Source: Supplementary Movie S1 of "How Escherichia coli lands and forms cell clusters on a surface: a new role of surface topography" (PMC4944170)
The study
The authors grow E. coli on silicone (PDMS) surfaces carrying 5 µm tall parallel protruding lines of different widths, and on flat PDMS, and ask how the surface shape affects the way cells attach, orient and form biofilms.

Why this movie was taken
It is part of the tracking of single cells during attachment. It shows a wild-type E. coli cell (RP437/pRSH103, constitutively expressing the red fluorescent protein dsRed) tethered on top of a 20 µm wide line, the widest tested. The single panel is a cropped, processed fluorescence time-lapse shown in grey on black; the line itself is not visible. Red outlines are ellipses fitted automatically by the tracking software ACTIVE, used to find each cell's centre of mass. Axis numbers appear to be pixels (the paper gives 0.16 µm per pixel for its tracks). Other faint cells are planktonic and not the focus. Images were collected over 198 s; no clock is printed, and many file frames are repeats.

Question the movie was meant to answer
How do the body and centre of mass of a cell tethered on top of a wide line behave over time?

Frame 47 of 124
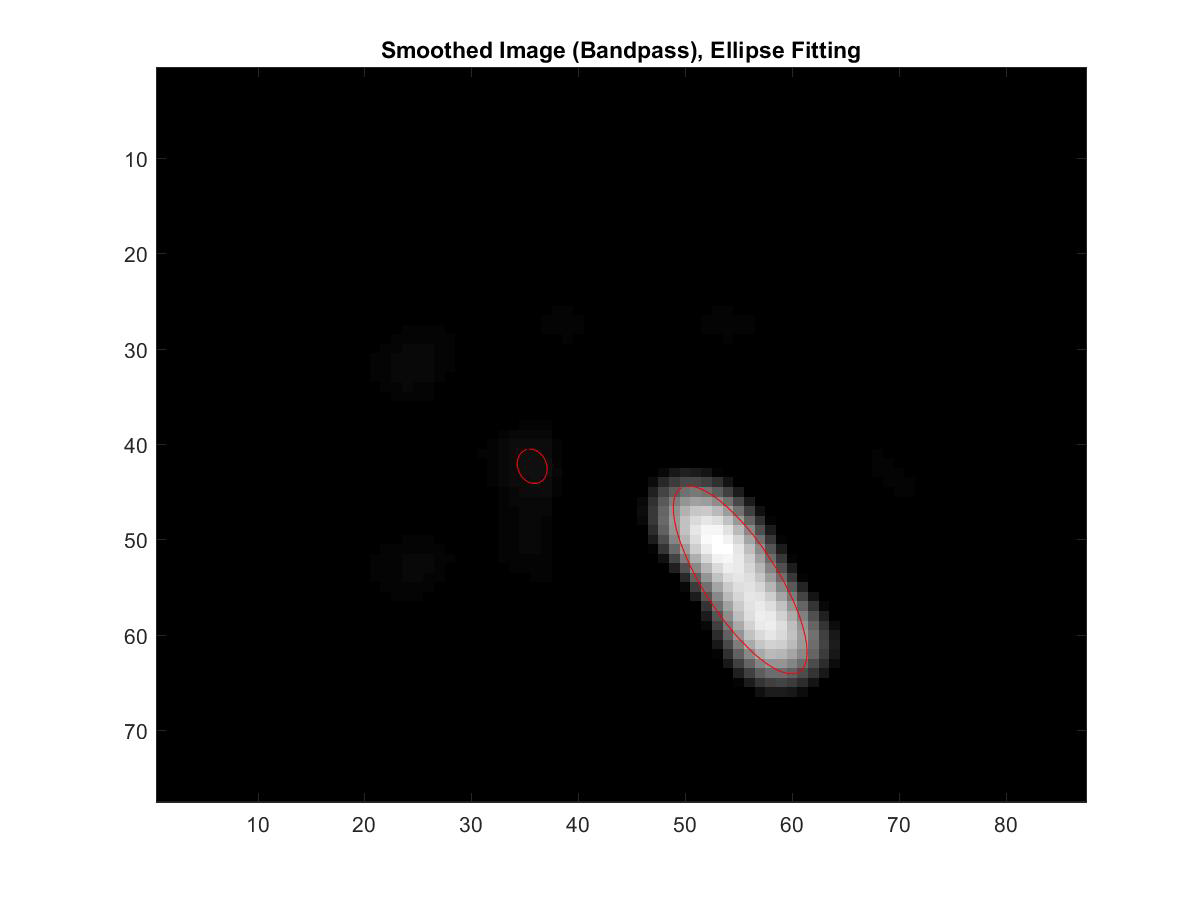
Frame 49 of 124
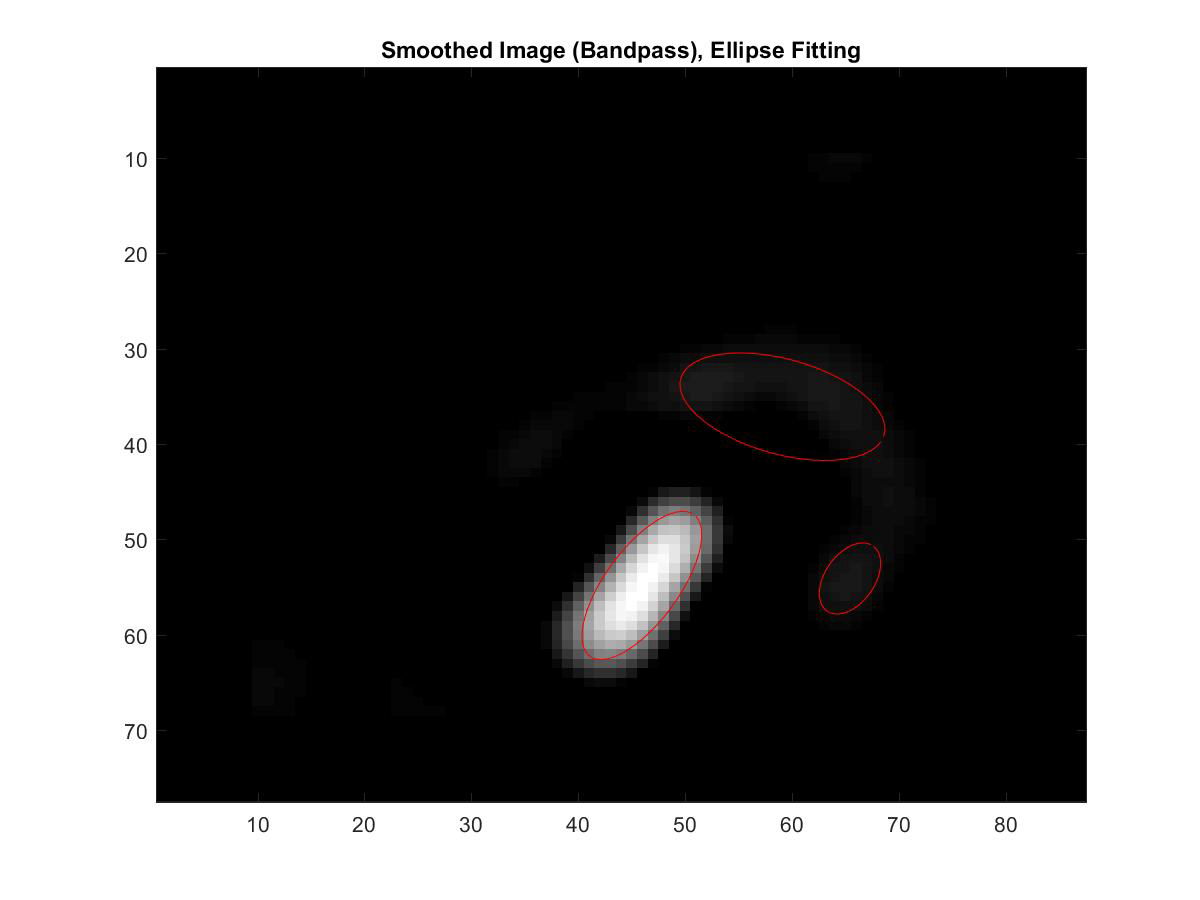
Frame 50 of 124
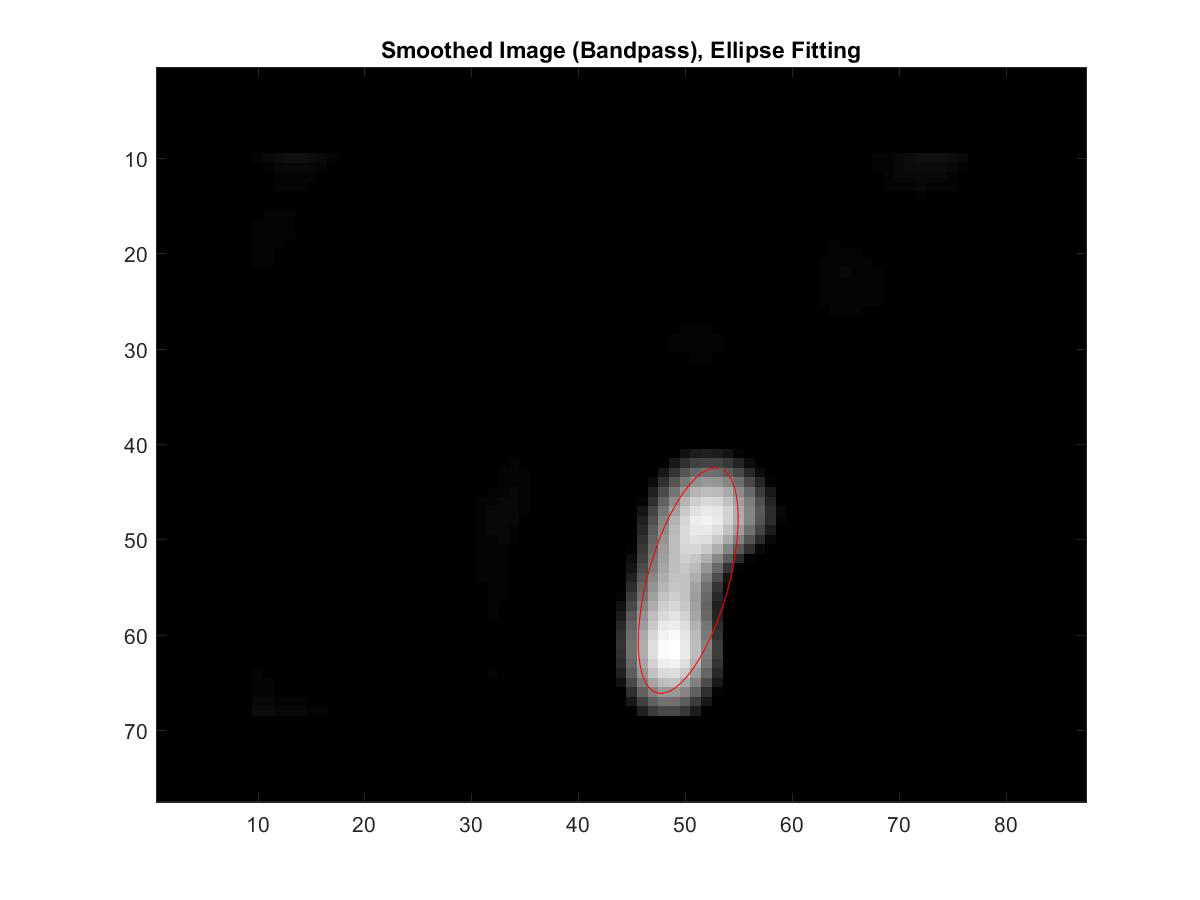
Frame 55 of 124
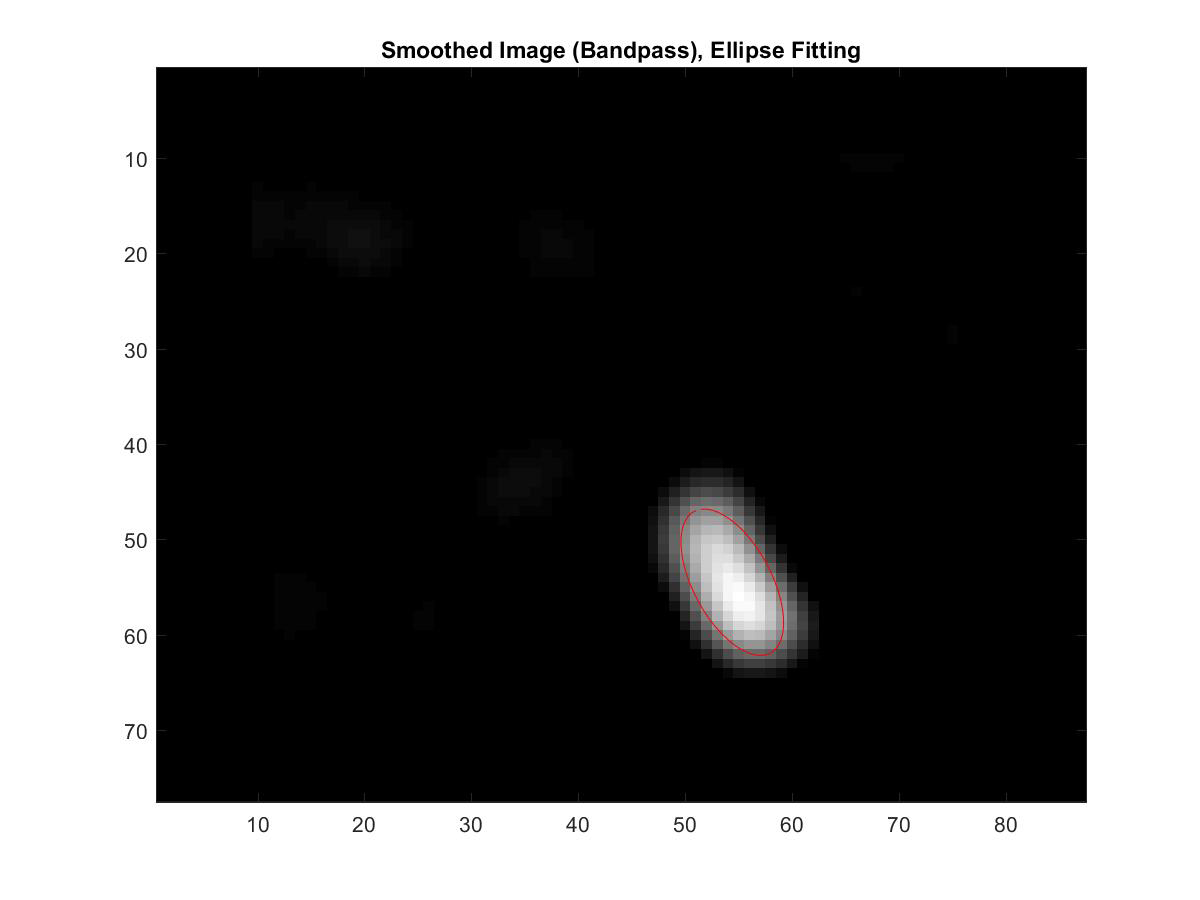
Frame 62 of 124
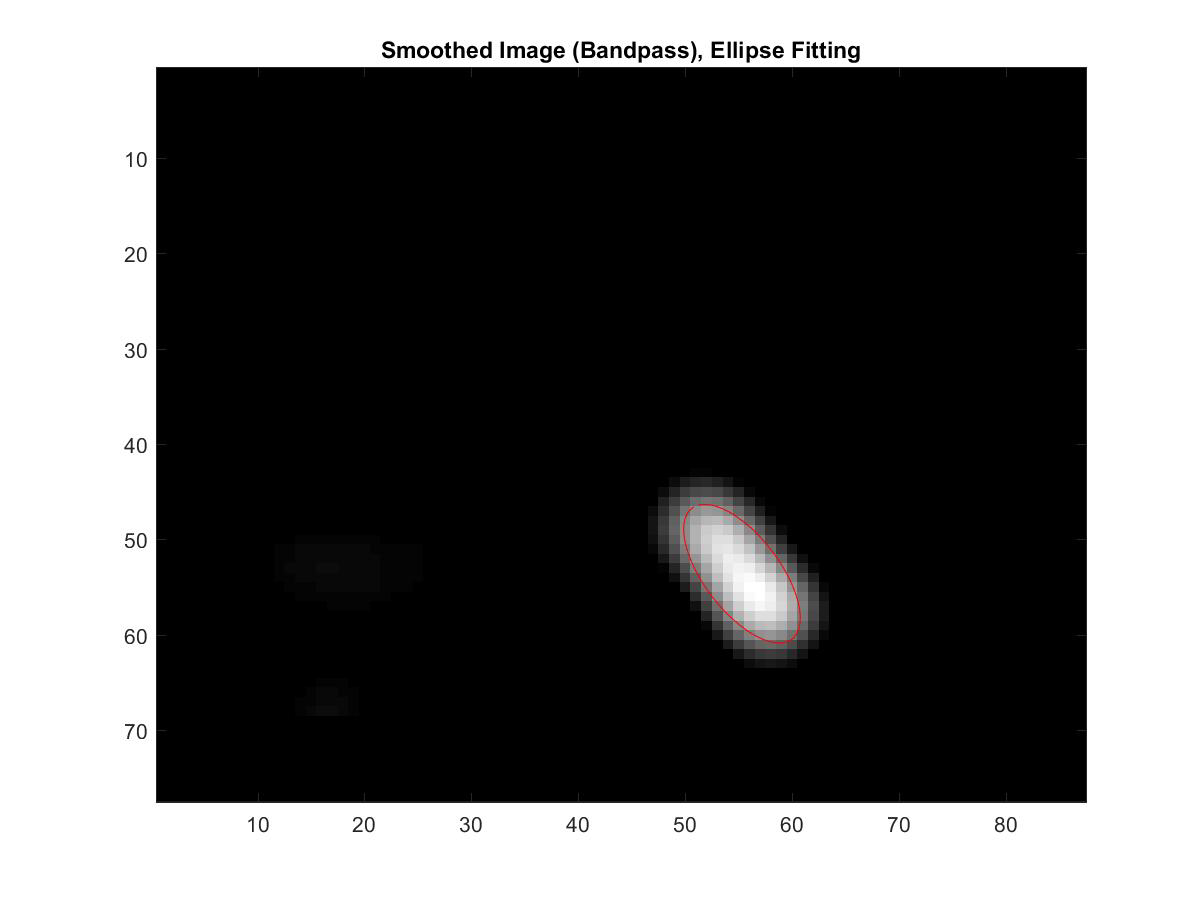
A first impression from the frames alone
A single tether passes from bounded swinging to net rotation. From my summary (these sheets end at frame 62): swings cancel through frame 62 and stay to-and-fro until about 82, then the followed heading gains about three turns in one sense, including one nearly unbroken turn over 106-117. Seen here: frames 1-62 never complete the circle. Inference: loss of extra bonds at one pole, softening of a twist-resisting link, or a change in motor switching bias could free the rotation. A change in rotation speed aliased by sampling about every 1.6 s could mimic it.

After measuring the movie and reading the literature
One tethered bacterium swings, then seems to turn
One bacterium held to a surface by one end was seen in only part of a circle for about two minutes and then all round it for the last minute, apparently making about three turns, but pictures 1.6 seconds apart do not prove those turns or show what caused the change.

One wild-type E. coli cell, held by one pole on silicone, was seen in only part of the circle for 82 frames and all round it for the last 42. This is one event in one cell; the only other movie cannot test it.

The limits come first. The cell's cause of change is untested, because nothing here reports on its motor or bonds. The three turns are what the shortest path between frames gives. They contain three steps of 94-127 degrees; if all three went the other way, the late gain would vanish. A single unchanged process also yields such a pattern somewhere in the movie in 5-9% of runs, and block permutation gives p 0.04-0.07.

What is seen is still orderly. Early headings span 239 degrees and end 31 degrees from the start; late headings gain 1053 degrees, with 74% of steps forward. Choice of pivot does not matter. A sector empty in 82 early frames holds 9 of 42 later ones, in about four visits, which needs no joining of frames. The reader's turn at 106-117 has every step forward, though its last step is 94 degrees. The late motion also stalls and reverses.

Steady fast rotation is an unlikely disguise, because neighbouring headings are correlated and a constant rotor matches the early gap in about 1% of frequencies. A cell that lingers in one sector and whips round between frames was not excluded; frames 11, 82 and 86 look smeared.

By estimate, heat could supply much of the early jiggling, and 20-50 pN nm would suffice for the late drift, less than one stator unit. The inferred restraint is much softer than a hook. The fitted pole moves 0.30 um somewhere about frames 61-86, which would suit a lost bond, but it drifts earlier too and stage motion is unchecked; cell length does not change. Bond loss and motor onset remain equal.

The paper pools positions and calls the path a regular circle; Figs 3, 7, S9-S11 add no heading in time. Nearest is a report of pauses and running in antibody-tethered E. coli, where extra tether points may favour pauses; restarts after stalling are also known. What remains is a single example during natural attachment, and a caution that a pooled circle need not mean steady rotation.

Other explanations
1. Loss of an extra bond at one pole (about 25% as cause). For: an empty sector opens; the fitted pole shifts 1.9 px (0.30 um) between windows 61-74 and 73-86, bootstrap error about 0.3 px, the largest step between windows. Against: the pole also drifts 1.4 px early with no release, stage drift is unchecked, the windows overlap and the shift is not timed to frame 82; projected length does not change (19.6 vs 19.3 px, p 0.13; 62-82 vs 83-103 p 0.74). Untested: bonds.

2. Motor torque onset or altered switching bias (about 25%). For: mean step goes from zero to positive; restart of stalled tethered motors is reported. Against: no speed levels resolved; 11 of 42 late steps backward. Untested: motor.

3. Softening of a twist-resisting hook (about 3%). Variance of about 0.3 rad2 would mean about 14 pN nm/rad (inference), far below the 400 pN nm/rad hook value. It applies only if the motor is locked.

4. Aliasing or hidden whole turns (about 20%). For: 1.6 s sampling, exposure not found, smeared frames. A cell that lingers in a sticky sector and makes fast full turns between frames was not simulated and is not excluded. Against: early median step 24 vs 50 deg shuffled, late 33 vs 86; a constant 0.2-5 Hz rotor leaves the early gap in 1.1% of frequencies. Of 27 switching settings, none gave gap then net turns, though a 0.05 Hz rapidly reversing rotor gave the gap in 65%.

5. Chance within one unchanged process (about 25%): 5-9% with split scanned, block p 0.04-0.07, in a movie chosen for this pattern.

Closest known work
Nearest: PMC10381017 (opened, passages): antibody-tethered E. coli switch among running, pauses and reversals; several tether points are said to make pauses more noticeable. Same: rotating and non-rotating spells in single tethered cells. Different: glass, antibody, silver study, fast imaging; no opening of a bounded heading range in the passages read. What is left as new is only one natural-attachment example on silicone, with order in time.

PMC8163892 (opened, passages): tethered Salmonella motors stall and restart as stators bind; stalls put down to probable pinning by tiny obstacles. Same transition; differs in imposed torque and resolved speed.

PMC5491521 (opened, passages): multiple reversible tethers confine Brownian motion; motile strains excluded, no rotation.

PMC6855561 (opened, passages): P. aeruginosa spinning then stopped, the reverse order.

PMC4944170 (source, opened): reports a circle and spinning before settling.

PMC9426426 and PMC9133114, opened in passages, used for stator torque and hook stiffness only.

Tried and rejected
Repeated or spliced frames: none identical. Dependence on pivot choice: nine fixed pivots leave the pattern. Projected-length change at 82: none. My earlier statement that no pole shift is seen near the change: narrowed, since a 1.9 px shift lies between windows 61-74 and 73-86. My earlier 0.1% figure: replaced by 5-9% with the split scanned. Frame-order shuffle: net gain p 0.028 over the movie, p 0.08 within the late part, so weak on gain though rejected on short-lag correlation. Free random walk for early frames: p 0.018. Smear by phase: median width 36 vs 39 deg, no clear difference. Movie S2: unusable.

